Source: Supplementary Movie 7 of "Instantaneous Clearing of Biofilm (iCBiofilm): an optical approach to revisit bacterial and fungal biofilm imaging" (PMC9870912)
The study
The authors soak bacterial and fungal biofilms in media that match their refractive index, so that light scatters less and thick biofilms can be imaged in depth. They also use a version without fixation to film living biofilms.

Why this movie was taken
It is one of several live recordings of biofilm formation by different staphylococcal species and strains. Here the strain is Staphylococcus aureus MR4, growing under static conditions and stained with MitoTracker Deep Red, a dye that labels living bacteria depending on their membrane potential. The clearing agent chosen for live imaging was iodixanol; its exact concentration here is not given in the main text. Imaging was on a Leica THUNDER DMi8 microscope. There is one 3D view, with axes in µm (about 600 µm or more in x and y, over 120 µm in z). Colour shows height, not different markers: red is 0 µm, through yellow, green and cyan to blue at 140 µm. The printed clock runs from 0 to about 24 h; the frame interval is not stated.

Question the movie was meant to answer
How are the cells of this strain distributed in space over time, and how do they behave, during biofilm formation?

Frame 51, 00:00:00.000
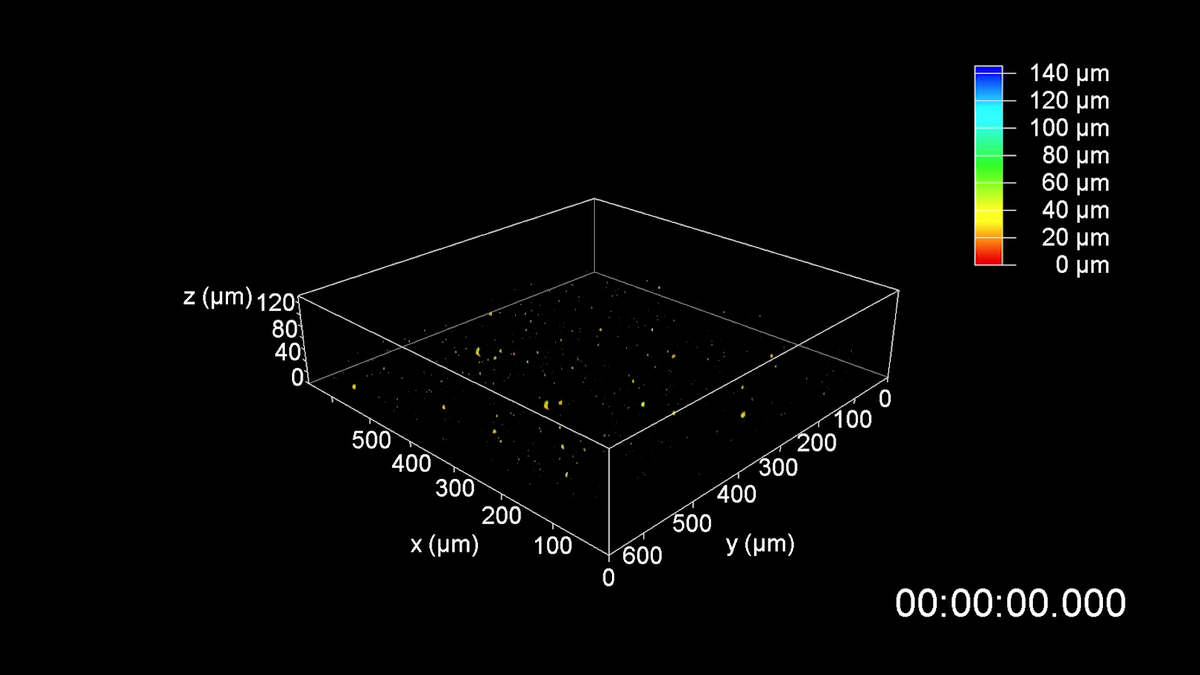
Staphylococcus aureus MR4 is at the inoculum stage here: scattered, energised cells and small clumps lie in a sparse layer, with no biofilm yet. S. aureus is a non-motile coccus about 1 µm across, so under static conditions cells reach a surface by settling and Brownian motion. In S. aureus generally, surface adhesins then hold the cells, division in successive perpendicular planes produces grape-like clusters, and a matrix of proteins, extracellular DNA and, in some strains, the polysaccharide PNAG binds them together. MitoTracker Deep Red accumulates in cells that maintain a membrane potential, so the signal reports living bacteria and leaves the matrix unseen.

Most bacteria lie at roughly 25–30 µm on the height scale, which probably marks the substrate, with the stack starting below it. The faintest specks could be single cocci or pairs. The few larger bodies, several µm or more across, are probably aggregates carried over from the inoculum, though axial blur may stretch them. One clump sits nearer 50 µm and may still be sinking. The space above is almost empty of labelled cells.

The next 24 h will test whether this strain spreads as a sheet, builds towers from these founders, or sheds and rearranges cells as it thickens.

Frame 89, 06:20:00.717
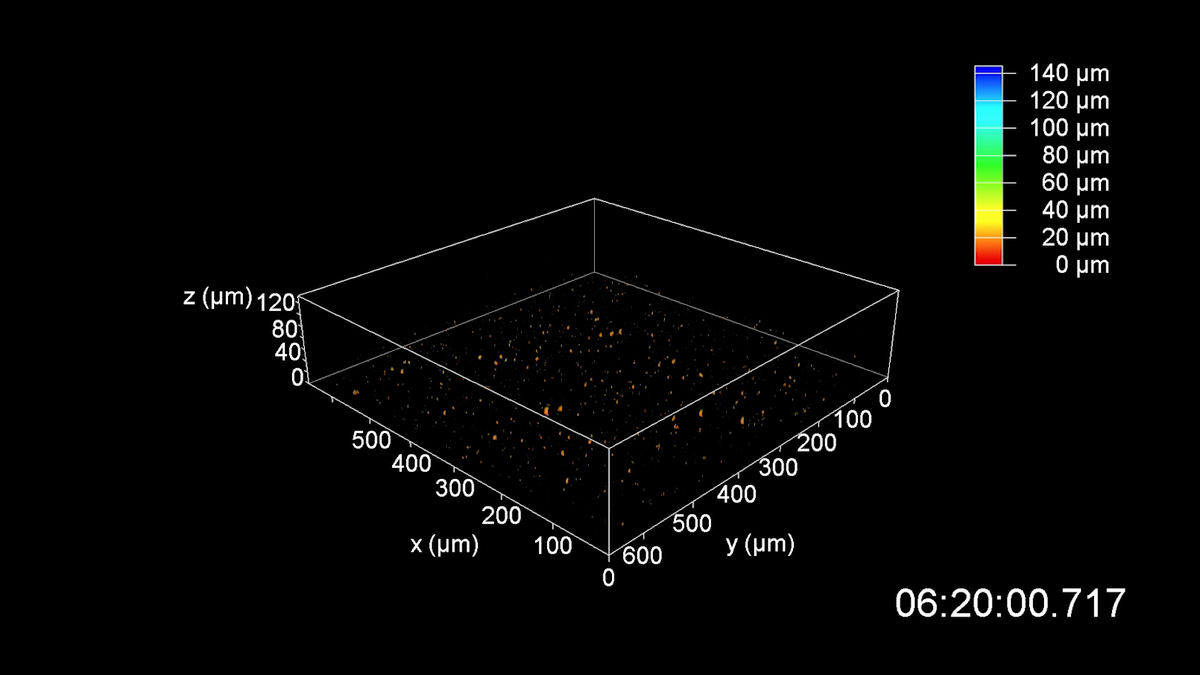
MR4 has come through a slow early phase and is now multiplying, but most of its new foci are not yet held in place. For about four hours the labelled cells change little, and nearly all keep their positions. Between 4 and 6 h the small foci about double in number across the whole layer, yet by 6 h fewer than half of the newer ones are found in the same place ten minutes later. Division whose daughters drift away, and late settling from the liquid, could both supply them.

Several founder clumps, including the large central one, hold firmly and barely enlarge, so the gain does not come from outgrowth at their edges; some may be dormant, or dye-bright debris. Other early clumps are loose. One large clump travels roughly 300 µm along the layer toward the back within 50 min and leaves the field, as if rolled or carried by gentle convection. The raised clump is gone by 0:10, when one of similar brightness appears on the layer about 90 µm away and stays there, so it probably landed. Another body appears only at 2:10, at about 80–90 µm.

The whole layer now reads about 15–20 µm. The founders have sunk with it, so focus drift is the likeliest cause.

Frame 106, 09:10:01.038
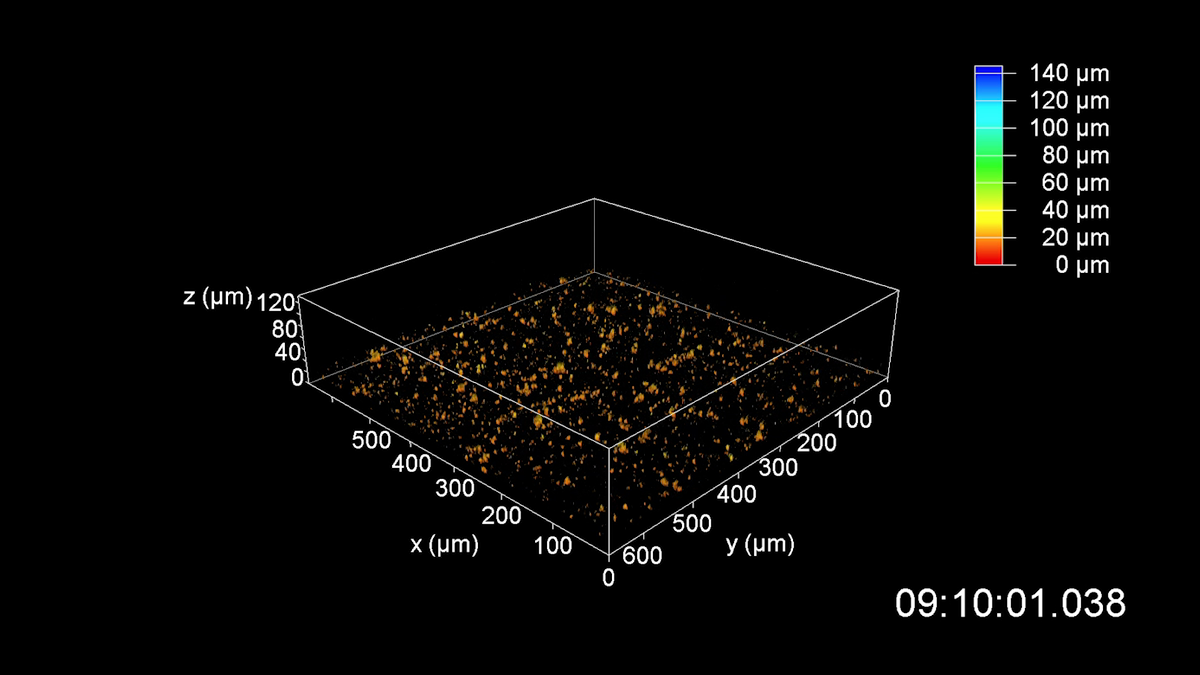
MR4 now fills the surface with a crowded field of small foci, and its growth accelerates. The labelled signal doubles in roughly 75 min between 6:20 and 7:40, and in about 45 min between 8:10 and 9:10, when lobed clusters appear and neighbours begin to abut.

Exponential division is the likeliest driver. S. aureus can double in roughly half an hour in rich medium, so a 45-minute doubling needs no other source. Few of the cells stay where they first appear, however: by 8–9 h only about a quarter of the foci are found in the same place ten minutes later. Daughters or small clumps must therefore drift, roll or be replaced by aggregates settling from a growing planktonic population, and the lobed clusters need not be clones that grew on the spot. A fixed display threshold could make the surge look sharper than it is.

The large central clump holds its place with little enlargement through 8:40, again suggesting that most gain is not from the founders; by 9:10 crowding makes it hard to follow. The layer stays low, mostly near 15–25 µm with some cluster tops slightly higher, and gaps remain, so cells are filling the surface patchily before any towers form.

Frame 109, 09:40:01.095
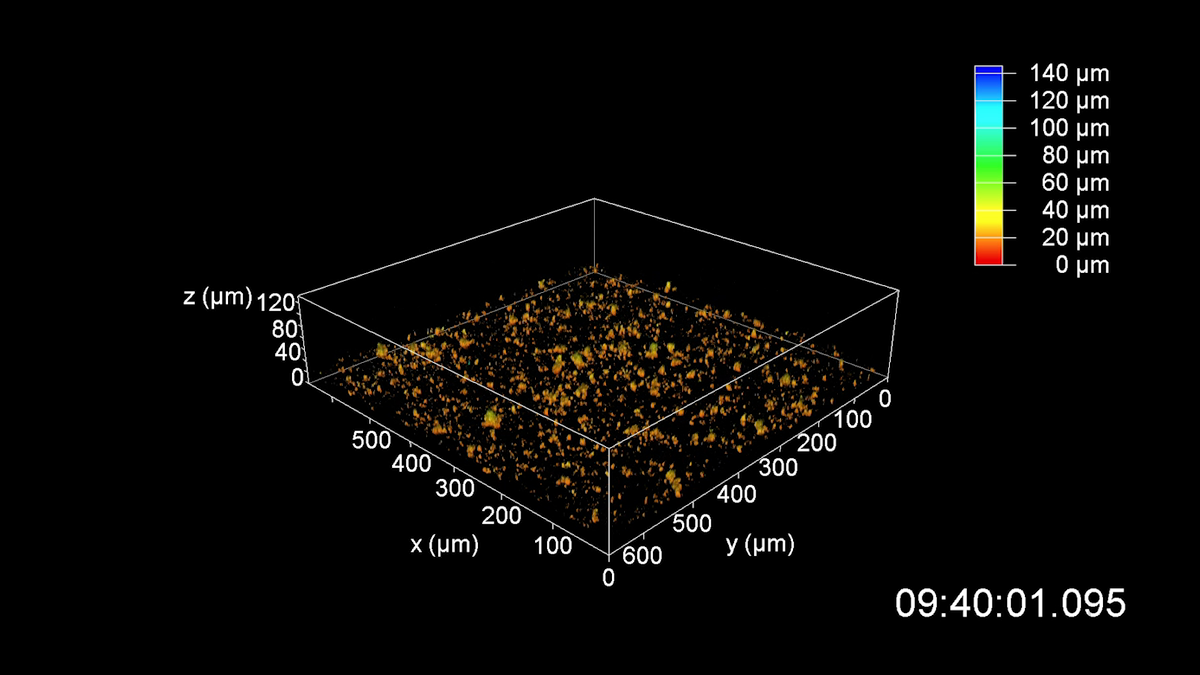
MR4 clusters are now coarsening as well as multiplying: the population gathers into larger, lobed aggregates, and some begin to stand above the layer. The field is denser at 9:40 than at 9:10, and several clusters reach roughly 40 µm while most cells remain near 15–25 µm. A focus shift would have moved the whole layer, so this is probably real vertical growth, though axial blur may exaggerate it.

Division alone does not explain the speed. Some large bodies, including one near the front left, appear within a single ten-minute step, less than a typical S. aureus doubling time. Settling aggregates or collisions between loose clusters are likelier there, with adhesins and matrix probably holding them once they touch. Most clusters still cannot be matched from one time to the next, although an elongated one near the front keeps its place from 9:30 to 9:40.

The layer is therefore largely mobile, with growth supplying cells and aggregation packing them.

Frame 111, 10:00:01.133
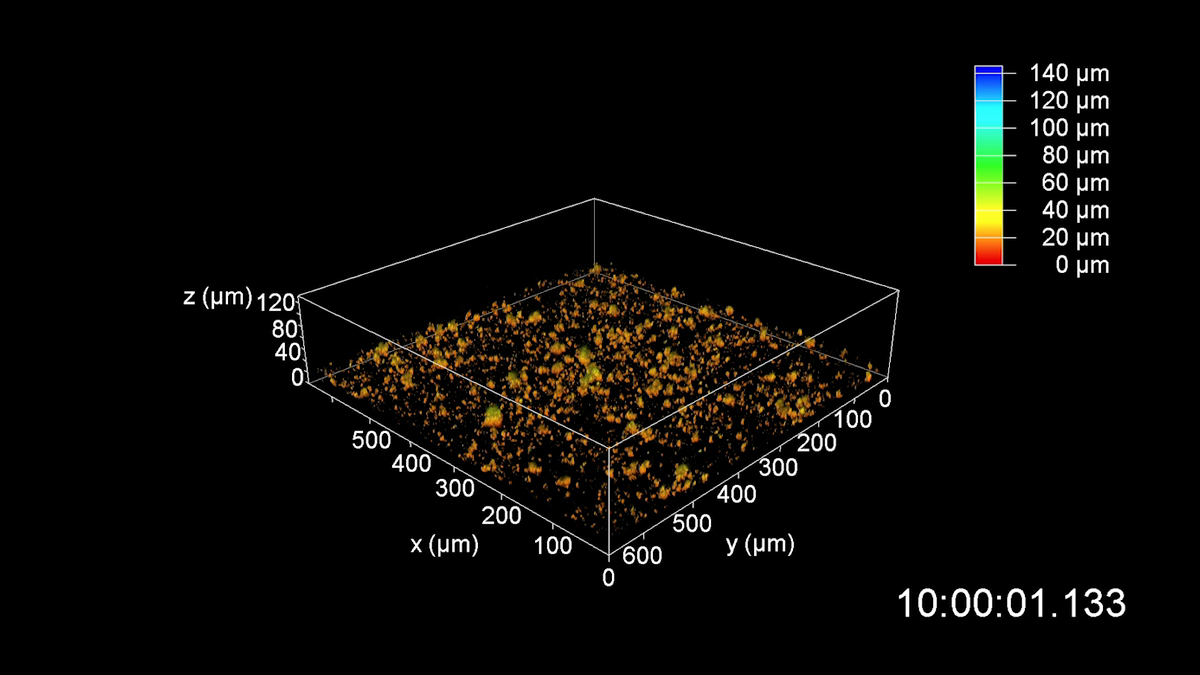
MR4 is now consolidating some of its aggregates into more stable mounds while the population between them keeps filling in. The large body near the front left, which had appeared abruptly, stays put through 10:00 and becomes broader and more dome-like, with its base near 20–25 µm and its top around 40–45 µm. Near the centre, several separate clusters give way by 9:50 to a close pair of tall ones, still there at 10:00 and now almost touching. Twenty minutes allows less than about one doubling, so gathering of existing clusters probably contributes alongside division. Surface adhesins and matrix could hold them, but neither is labelled.

Cohesion is not rigid, however: the elongated front cluster, which I noted as holding its place, shifts slightly by 9:50 and is a rounder body with a neighbouring lobe by 10:00. Many smaller clusters still cannot be followed between times. More tiny foci also dot the gaps by 10:00, perhaps newly settled or shed cells, or dividing cells becoming detectable.

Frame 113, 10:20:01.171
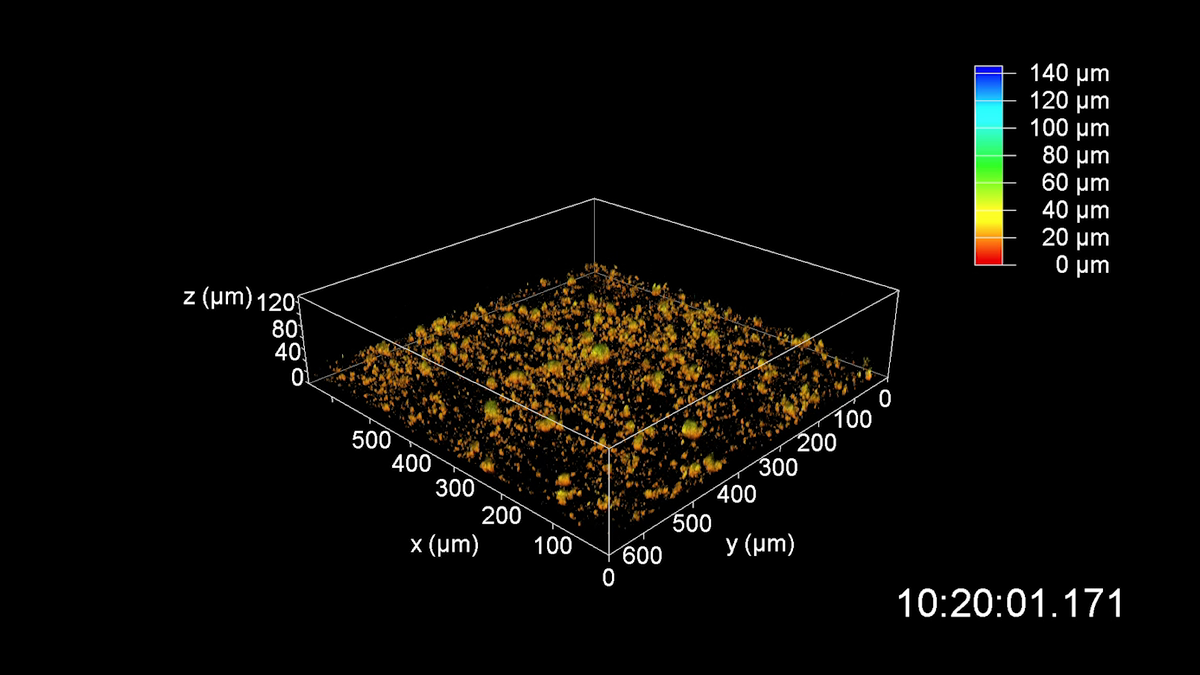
MR4 keeps packing cells into rounded mounds, but the mounds are still being rearranged. The central pair is not locked together: by 10:10 its members are more clearly separated, and by 10:20 a single broad, smooth dome dominates, with a smaller cluster beside it. Fusion is plausible, but displacement of one member fits too, so I was too quick to call this pair a stable mound. Toward the front right, a cluster visible at 10:10 has become a compact dome by 10:20, slightly displaced. Rounding this quickly suggests that loosely bound cocci are being drawn together, probably by cell–cell adhesion and matrix, with division adding cells.

The front-left mound stays anchored without clear enlargement, so persistence does not guarantee rapid growth. Smaller clusters and tiny foci crowd the gaps further. A few specks well above the layer at 10:10 are gone by 10:20, as expected of suspended cells or small aggregates passing through, so exchange with the liquid probably continues.

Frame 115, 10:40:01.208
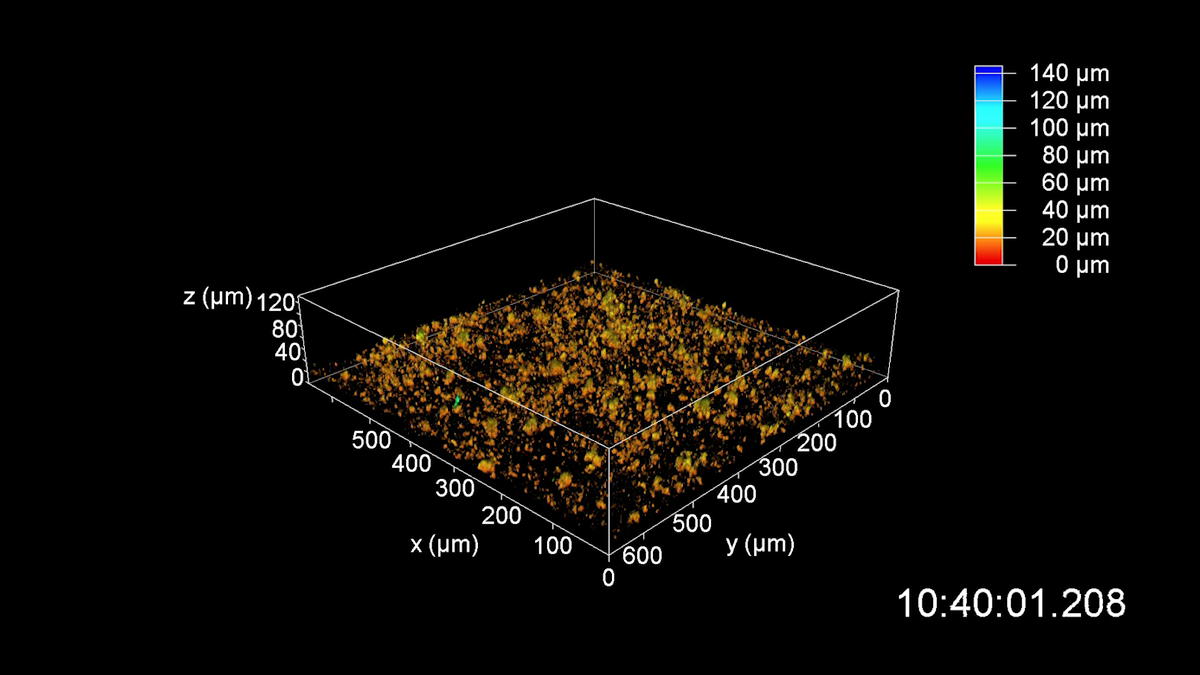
MR4's mounds turn out to be temporary: the population is now rearranging into looser clusters in an increasingly crowded carpet. The smooth central dome is gone by 10:30, with a more diffuse cluster nearby that remains at 10:40. The compact front-right dome likewise gives way to two irregular bodies by 10:30, and the front-left mound no longer holds its place. I was therefore wrong to treat rounding as matrix-backed consolidation and the front-left mound as anchored.

Ten minutes is too short for division to explain this. Weakly attached aggregates probably roll, drift or break up, perhaps nudged by gentle convection. In other S. aureus strains grown under flow, nuclease cuts matrix DNA and releases many cells early, with a fall in cover (PMC6960292). Here the labelled cover keeps rising, so cells are being moved more than lost, and no such release is shown.

Attachment varies: a small front-left cluster stays put throughout, and an irregular front-right one persists from 10:30. Fine foci fill more gaps, probably through both division and fragmentation. A lone body at roughly 80–100 µm at 10:40 is probably suspended. Most cells remain near 15–25 µm.

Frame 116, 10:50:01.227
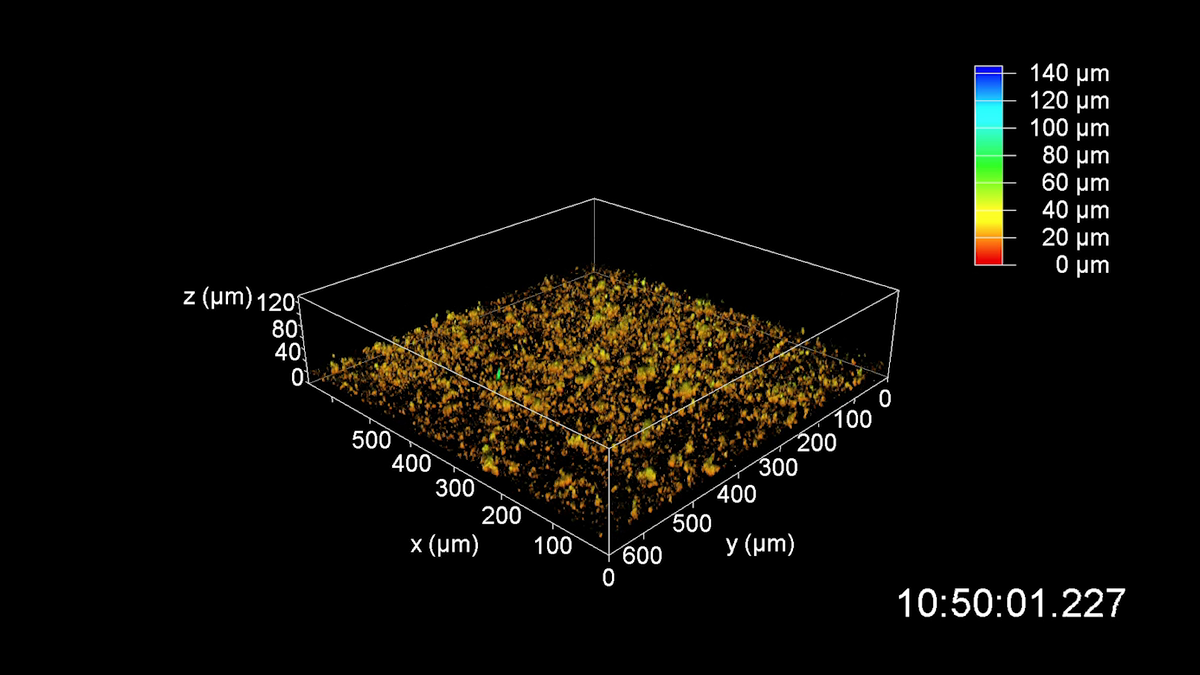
MR4 keeps filling its carpet while clusters continue to turn over, and a small part of the population now rises above the base. At 10:50 the foci are denser, especially through the middle of the field, and a few cluster tops reach about 40 µm while most foci stay near 15–25 µm, so this is not simply a focus shift. Ten minutes of division could add only part of this; settling and redistribution probably supply the rest, since the rightmost corner has lost clusters.

Attachment remains mixed. The small front-left cluster holds its place and gains a taller lobe, most simply explained by capture of a passing aggregate. A front cluster also stays but looks broader and looser, whereas the irregular front-right cluster has been replaced by separate bodies, so its persistence was brief.

A body again sits at roughly 80–100 µm, farther back; it may be the same aggregate drifting or another. Dense iodixanol could slow sinking and prolong such exchange.

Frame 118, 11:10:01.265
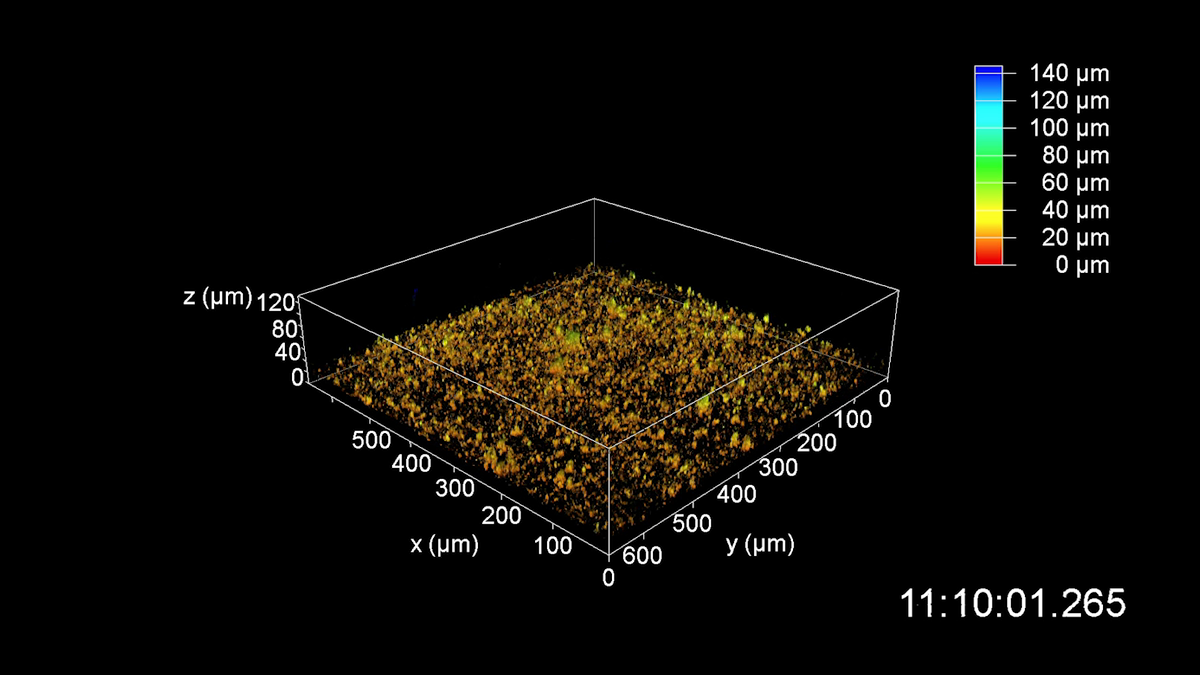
MR4 is filling its carpet with small, mobile units rather than building on its largest clusters. By 11:10 fine foci have filled many of the gaps, including the sparse front corner, and the layer looks more even and fine-grained than at 10:50, still mostly near 15–25 µm. Twenty minutes allows less than one typical doubling, so break-up of loose clusters and settling probably add to division. Mobility is now close to complete: almost none of the fine pattern at 11:00 can be recognised at 11:10, so the carpet is crowded but not yet bound.

Large clusters still turn over. The front cluster becomes several bodies at 11:00 and is hard to recognise at 11:10. A broad mound left of centre at 11:00 is replaced by a taller one, around 40–50 µm, farther back; this could be drift or a new arrival. The small front-left cluster remains the best-held, but its taller lobe is gone by 11:00, so the capture I proposed was at most brief.

Bodies at roughly 80 µm and above appear near the back at 11:00 and are gone by 11:10, with only a faint one near the top of the stack, so exchange with the liquid probably continues.

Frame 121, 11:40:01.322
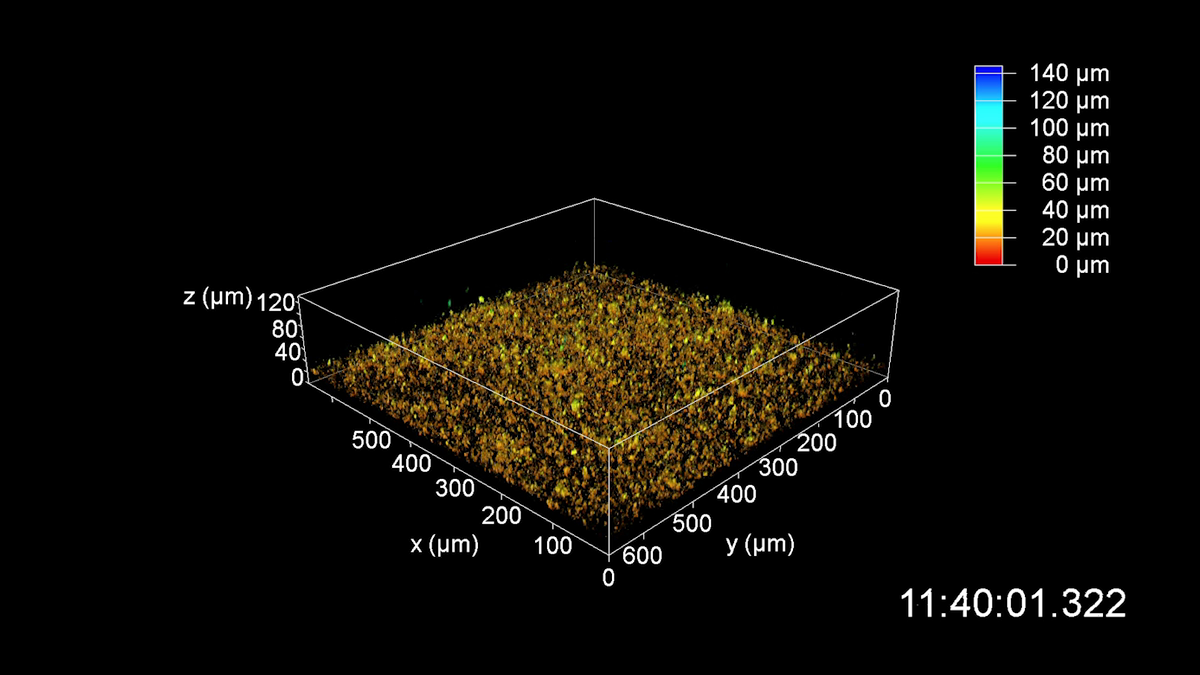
MR4 closes much of its remaining open space with cells that are still on the move, turning a field of separate clusters into a nearly continuous, fine-grained carpet. Small energised foci fill gaps at each step through 11:40, including the front corner, while the larger lobed clusters blend in or disappear. From one view to the next almost the whole fine pattern is replaced, with no common shift that would mean the field had simply moved. In a companion recording of the SE21 strain, with the same dye and interval, a similarly dense layer keeps its pattern, so this looseness probably belongs to MR4 rather than to the imaging. Division could supply much of the gain, with settling and rolling spreading the cells; stronger dye uptake could also contribute.

The carpet gains little height: most cells stay near 15–25 µm, with scattered tops around 40 µm, so MR4 still spreads laterally rather than building towers. The tall mound left of centre is lost by 11:20, and the small front-left cluster can no longer be followed confidently.

Several bodies at roughly 80–130 µm appear at 11:20 and others at 80–100 µm at 11:30, with few left by 11:40. They are probably suspended aggregates; whether they are arriving or being shed is unclear.

